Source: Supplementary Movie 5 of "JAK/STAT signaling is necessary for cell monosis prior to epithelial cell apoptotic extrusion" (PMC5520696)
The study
The authors use fixed-tissue 3D reconstruction, live imaging and genetics to examine how surplus polar cells are removed from the follicular epithelium, the single layer of somatic cells around each germline cyst. It was already known that each follicle pole starts with about 3-6 polar cells and that apoptosis reduces them to two during early oogenesis.

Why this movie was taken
It is part of the live description of this elimination in follicles without RNAi or caspase inhibition. A cultured stage 3 follicle with a group of three polar cells is filmed from the top, looking along the apical-basal axis. The single grey channel is PH:chFP (Pleckstrin homology domain fused to Cherry), which outlines polar cells and surrounding follicle cells. Each frame is a single 1 µm confocal slice at the lateral level; stacks were taken every 1.5 min. Figure frames from this movie span about 710 min; the movie's exact start and end times are not given. No printed clock or scale bar is visible in the frames checked.

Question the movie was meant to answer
What happens over time to the surplus polar cell and its material, and what do the neighbouring cells do?

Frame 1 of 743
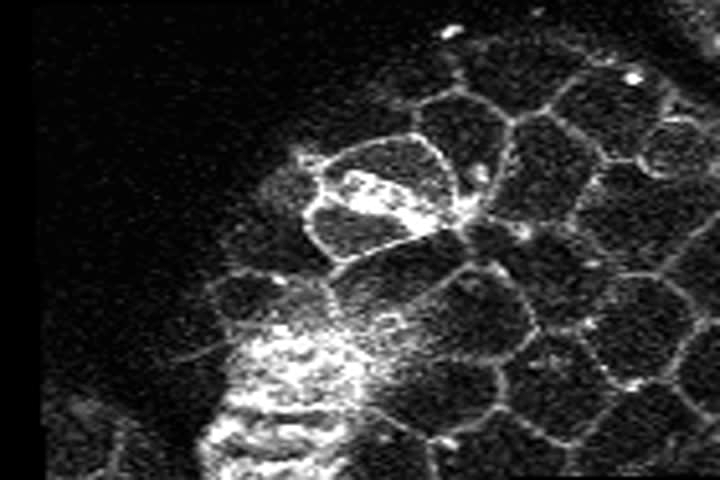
The anterior or posterior pole of a young follicle is shown here, where a small group of polar cells sits within the single-layered follicular epithelium covering the germline. Polar cells act as a signalling centre: in other work, they secrete the JAK/STAT ligand Unpaired, which patterns nearby follicle cells and helps specify the stalk linking adjacent follicles. Each pole starts with a variable number of polar cells, and apoptosis trims it to exactly two. This movie follows how a group of three loses its extra member without opening the epithelium, and where the remains go.

PH:chFP binds phosphoinositides in the plasma membrane, so it outlines each cell. The two larger polar cells have stronger outlines than the polygonal follicle cells and enclose a narrow, intensely labelled strip. This is probably the third, surplus cell, already squeezed between its sisters with its membrane crumpled or folded, so elimination may be under way; shape alone cannot prove caspase activation. One end of the strip reaches a bright contact with neighbouring follicle cells, where small labelled bodies lie nearby. These could be early fragments or ordinary endocytic membrane. The dense, flattened membranes beside the pole are probably stacked stalk cells. The surrounding follicle cells remain tightly joined, with no visible gap.

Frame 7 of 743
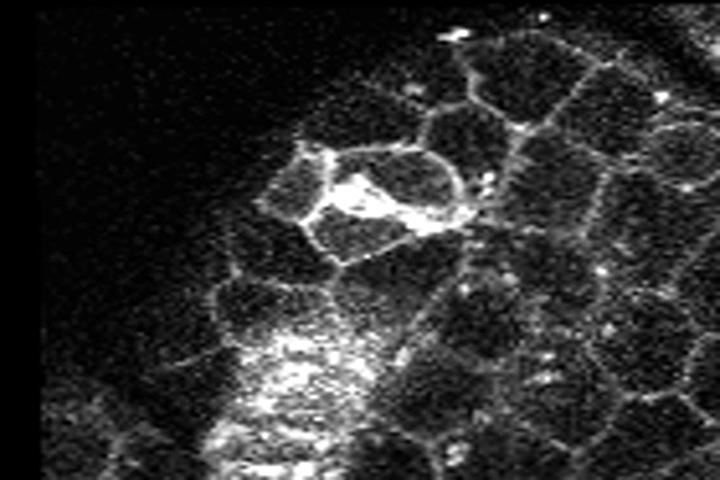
The surplus cell remains wedged between its two sisters, still being squeezed rather than already gone. At 1.5 min per stack, about 9 min have passed. PH:chFP now marks a wedge that narrows toward the inner contact, its broad end meeting the follicle cell on the opposite side of the pair. The mottled interior closes up, reopens and closes again, so the membrane is probably crumpled and mobile; steady shrinkage cannot be claimed yet.

The livelier site is the inner contact. There, a labelled bridge briefly joins the strip to the neighbouring body, then that link is lost and two smaller puncta remain beside it. This could be a fragment pinching off the dying cell and breaking up, perhaps inside a neighbour, which would fit early engulfment. A protrusion from a neighbour, or material moving through this single slice, would look similar. The two sister cells keep smooth, continuous outlines, and the epithelium shows no gap around them.

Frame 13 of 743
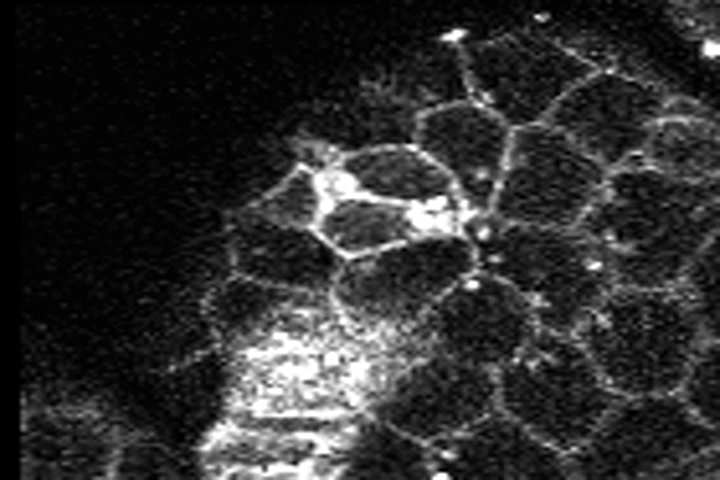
The two sister cells now meet along most of their shared border, and the surplus cell no longer lies between them as one wedge at this level. PH:chFP narrows to a single strong line in the middle, leaving one membrane-rich mass at the outer end and another at the inner contact. The switch happens within one stack and then holds for about 7 min. Because neighbouring outlines shift at the same moment, a small change in slice depth may explain some of it, and the two masses could still be joined above or below.

The inner mass broadens and becomes lobed, with separate bright knobs by the end. This fits a shrinking cell whose membrane is folding or blebbing, probably as its sisters press together. Small labelled bodies persist just beyond it, among the follicle cells, but none is clearly seen detaching from the mass, so fragment uptake remains a guess. The surrounding epithelium stays closed.

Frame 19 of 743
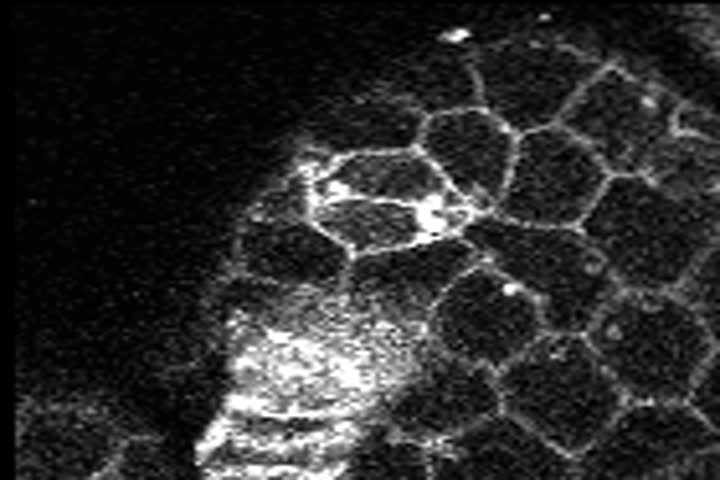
The surplus cell's membrane is becoming concentrated at the two ends of the pair, as the sisters hold their contact and seem to consolidate it. Over these 9 min the PH:chFP line between them thins toward an ordinary cell border. The outer mass shrinks to a discrete body at the outer corner of one sister. Midway (frame 17), it briefly reaches past that corner as a second bright spot against a flanking follicle cell, perhaps a first piece leaving the pair sideways. One slice cannot show whether what remains lies inside that sister or against her membrane.

The inner mass keeps its lobes but becomes more compact, and a small dark compartment bounded by thin membrane opens between it and the follicle cell contact. This could be remaining cytoplasm of the dying cell, or the tip of a sister or neighbour closing around it; a depth shift could also expose it.

Farther from the inner contact, two puncta at a follicle cell junction give way to one, which then appears inside the edge of a follicle cell. That suits internalised material, though its origin is untraced. The epithelium remains closed.

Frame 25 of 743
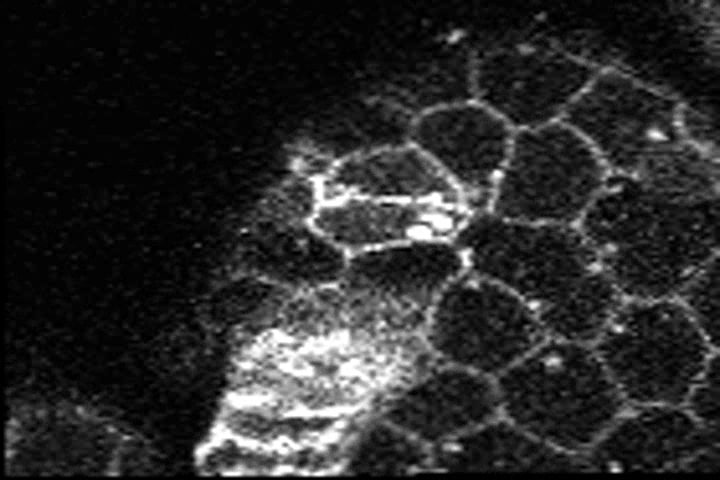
The surplus cell's membrane-rich remains appear to be breaking into separate bodies at the inner end of the pair. For the first 6 min the inner mass stays a compact block spanning that end of one sister, with the small compartment still behind it. Within one stack it then resolves into two elongated bodies inside that sister's outline, a pattern still present in the current frame. This fits fragmentation of a dying cell, perhaps with the sister wrapping around or engulfing the pieces. However, neighbouring cell outlines shift at the same moment, so a deeper or shallower slice could simply reveal bodies that were already separate.

The PH:chFP line between the sisters is strong again, and the outer body spreads along it. The earlier thinning was therefore not a lasting return to an ordinary border; some membrane of the surplus cell may remain there. The punctum inside the follicle cell leaves this slice without a traceable route. Neighbouring follicle cells show no gap.

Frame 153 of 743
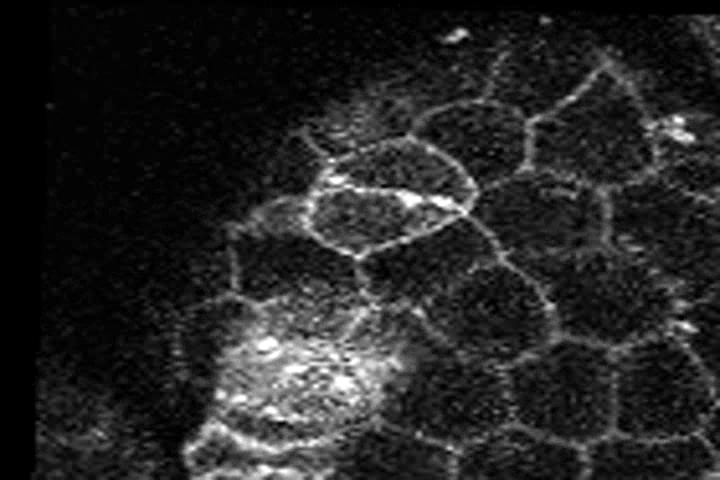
A flanking follicle cell now seems to take up a large piece of the corpse, while the sisters keep their shared border. Soon after the interval begins (frame 27), a compact PH:chFP body appears in or against the follicle cell at the outer end of the pair, beside the shrinking outer mass, and enlarges over about 15 min. By frame 85 it is a round, bounded compartment with a bright patch at one side; a paler round one with a bright core is there at frame 143. This succession fits engulfment and phagosome formation, though the crossing itself is not resolved.

About three hours have passed, if each frame is one stack. At the inner end, two bodies still resolve late on, one on the shared border and one within one sister's outline, so the earlier separation looks lasting. A thin-walled compartment beyond them narrows over the last half hour, probably the dying cell's last cytoplasm or an enclosing cell tip. Another body, at the other sister's inner corner, shows in or against an adjacent follicle cell around frames 37-97 and 129-137, then fades, so more than one follicle cell may take up pieces.

In the current frame one sister looks clear and the outer follicle cell body is only a haze; because the stalk membranes sharpen at the same moment, a depth change may hide both. The epithelium stays closed.

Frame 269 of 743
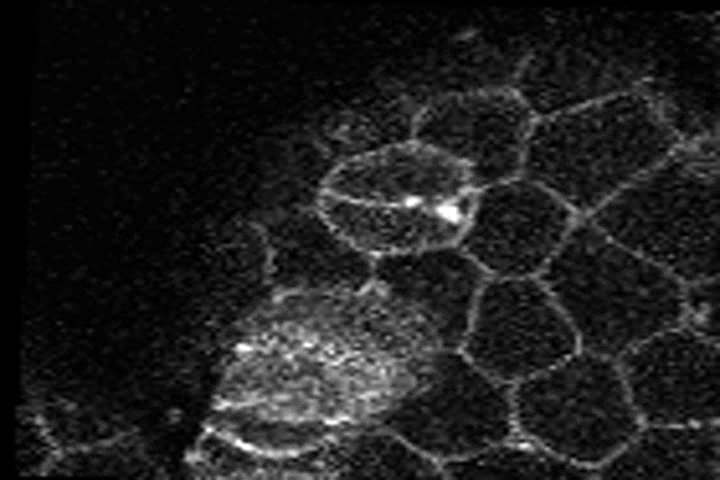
The surplus cell's remains persist as compact, membrane-rich bodies in two places, so clearance is slow compared with the earlier collapse. Roughly three hours on, PH:chFP still marks a dense body within one sister's outline near the inner end of the pair and a smaller one on the shared border. During the last half hour, the inner material changes from a lobed cluster to elongated pieces and then an oval body, vanishes, and returns. Neighbouring cells and stalk membranes shift too: brightness across the whole field rises and falls about every 36 min, which suggests that the slice depth drifts in a regular cycle. That explains much of the flicker, so fusion or compaction is not shown.

The round body in the follicle cell flanking the other sister, first seen soon after frame 25, is still there. It recurs at matching points of the cycle as a mottled sphere with one or two bright lumps, strongest around frames 229-257. Its fading in the current frame comes as the stalk membranes reappear, so depth is the likely cause. A membrane-filled sphere held in one place for hours fits a phagosome whose contents are being broken up, although uptake was not resolved. The sisters otherwise share a thin, continuous border, and the epithelium remains closed.

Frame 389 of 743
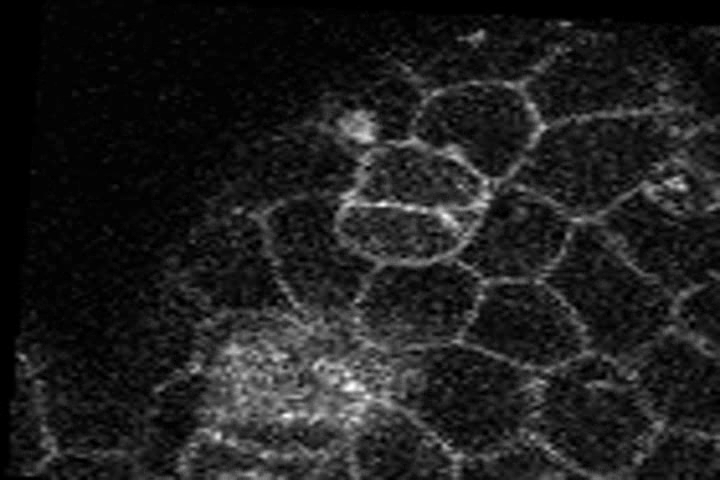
The surplus cell's remains are still being held rather than cleared. Roughly three more hours have passed if each frame is one stack, and a membrane-rich body remains near the inner end of one sister. Its shape varies, briefly appearing lobed around a dark centre, and it is dimmer in the current frame. PH:chFP has flickered here before, so this dimming does not show digestion.

The round body in the follicle cell flanking the other sister persists through the interval, coming back whenever the slice returns to a similar depth. Its mottled contents gather into larger lumps and grow brighter relative to the cell borders, so by the last half hour it stands out in nearly every stack. This suggests a maturing phagosome whose membrane cargo is condensing, though the general fading of the borders over time adds to the contrast. Smaller puncta also recur along that sister's inner edge. A granular cluster one or two follicle cells away could be further debris or unrelated endocytic membrane.

The sisters keep one continuous shared border, and the epithelium stays closed, so slow clearance does not visibly disturb either.

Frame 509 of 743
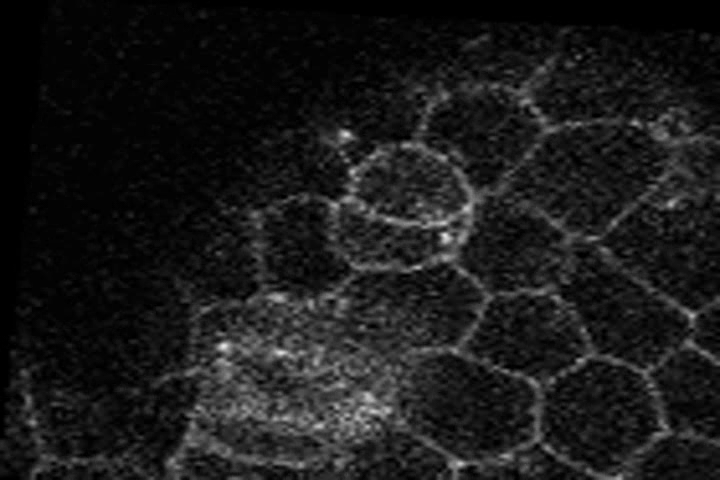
The follicle cell's phagosome-like body is condensing, and remains may also be held inside a sister, after roughly three more hours if each frame is one stack. The body in the follicle cell flanking the other sister changes from a mottled sphere to a small, dense oval. It covers about a third less area than around frame 389 and outshines the cell borders more strongly. It does so at matching points of the depth cycle, so the shrinkage is not just a different slice. This fits a phagosome compacting its cargo during digestion.

In the last half hour, PH:chFP also shows a rounded body standing clear of the outline of the sister that held the earlier inner material, surrounded by her interior for a few minutes around frames 501-503. This supports a phagosome inside her more strongly than the earlier border-hugging shapes did, though a neighbour's process pushed into her, seen in one slice, could look similar. A second body briefly appears in or against the other sister, so both may hold pieces, but no uptake is seen.

Both the follicle cell body and the sister's body are only puncta in the current frame, but they were much stronger minutes before, so final clearance is not shown. The sisters keep a continuous shared border, and the epithelium stays closed.

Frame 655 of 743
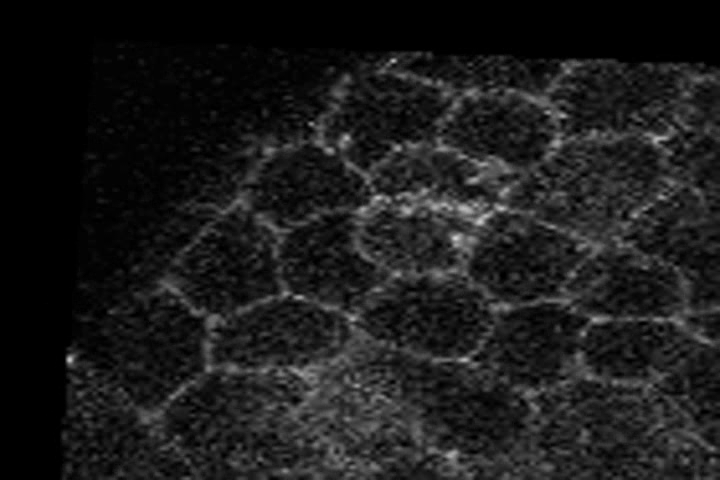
The follicle cell's phagosome-like body is dwindling, and the epithelium is still growing while this happens. The dense oval beside the other sister stays bright until about frame 590 and then shrinks, reaching roughly half its earlier area before becoming the small spot seen now near a follicle cell junction. A body that has stayed in one place for most of the movie and keeps getting smaller is what digestion inside that follicle cell would produce.

About 3.6 h after the previous note, if each frame is one stack, PH:chFP also still marks a compact body near the inner end of the same sister, so the earlier dimming there was not final clearance. The sisters' border looks thicker and granular, possibly from clinging debris or an oblique slice, as the whole pair blurs around frames 631-645.

Near the inner end of the pair, about one cell away, a follicle cell rounds up and stays large and round for about half an hour. It lengthens, pinches in the middle, and within about 6 min a new border crosses it, leaving two daughters that persist to the current frame. This is almost certainly mitosis and cytokinesis: follicle cells are known to proliferate until about stage 6, whereas polar cells leave the cell cycle early. The daughters stay within the sheet, with no visible gap.

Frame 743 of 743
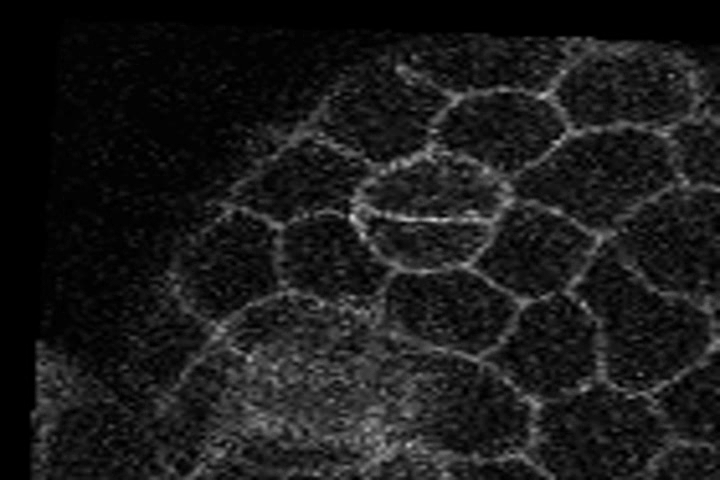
The pole has reached its two-cell state at this level, and the surplus cell's last visible remains have gone, first from the follicle cell and then from the pair. About 2.2 h have passed, if each frame is one stack. The spot in the flanking follicle cell disappears about 15 min into the interval and does not return in nearly two hours, through about three rounds of the depth cycle, while that cell's borders stay sharp. After its long shrinkage, this is most simply the end of phagosome digestion.

Until late in the interval, PH:chFP still marks a compact body at the inner corner of the same sister, against the adjoining follicle cell. It becomes diffuse over about 5 min, then stays absent for the final 20 min or so. The nearby membranes remain sharp, which makes digestion likely, but this absence covers less than one depth cycle, so movement to another depth or transfer into the follicle cell remains possible.

The granular border between the sisters is now thin and nearly straight, after small spots on it come and go. The pair shares a rounded outline, probably reflecting strong mutual adhesion and cortical tension. Follicle cells contact the pair all around, with no gap, so at this level the epithelium stayed sealed as it lost the cell.

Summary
A follicle pole removes its surplus polar cell by letting the two sisters close up while a neighbouring follicle cell takes in and probably digests much of the corpse. At the start, PH:chFP shows the third cell as a crumpled strip wedged between them. By about 18 min (frame 13), the sisters meet along most of their border at this level, leaving membrane-rich masses at both ends. From about 40 min (frame 27), a body appears in or against the follicle cell at the outer end, beside the shrinking outer mass. It becomes a round, mottled compartment, condenses to a dense oval by about 12.7 h (frame 509), shrinks to a spot by about 16.4 h (frame 655) and is gone soon after frame 665. At the inner end, separate bodies beside or inside one sister flicker for hours and disappear about 20 min before the end (about 18.5 h). A nearby follicle cell divides before frame 655. Two polar cells remain in a closed sheet. Times assume one 1.5-min stack per frame.

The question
The movie answers much of it. The surplus cell is already collapsed in frame 1, then becomes separate remains (frames 13-25). Engulfment and digestion by a flanking follicle cell is best supported: one body can be followed there at matching depths from frame 27 to frame 665 as it rounds, condenses, shrinks and vanishes. Holding of debris inside a sister is possible, best seen around frames 501-503. Neighbours keep the epithelium closed: the sisters extend their shared contact (frames 13-19), and follicle cells stay joined around them. The moment of uptake is not resolved. The slice depth seems to drift in a regular cycle of about 24 frames, so single disappearances mean little, and without a caspase or phagosome marker, apoptosis and digestion are not shown directly.

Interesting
First, the sisters close up within minutes but debris lasts more than 17 h, and the follicle cell body about 16 h. Follicle and polar cells may be slow, non-professional phagocytes, or PH:chFP may outlast most of the corpse. The persistence is fairly certain; its cause is not. Full stacks with Draper, Rab7 and lysosome reporters, and Draper knockdown in each cell type, would test this.

Second, the follicle cell body first swells into a pale, mottled sphere with bright lumps and only hours later becomes small and dense, brighter relative to cell borders. This might reflect a phagosome that fuses with other compartments, then condenses its cargo, though fading borders add to the contrast. Following the same body with an acidity sensor and a Rab5-to-Rab7 handover marker would tell.

Third, a follicle cell about one cell from the pair divides late. Follicle cell division is expected then, so replacing lost area is only a guess. Division rates near poles with and without cell death, blocking death with p35, would tell.

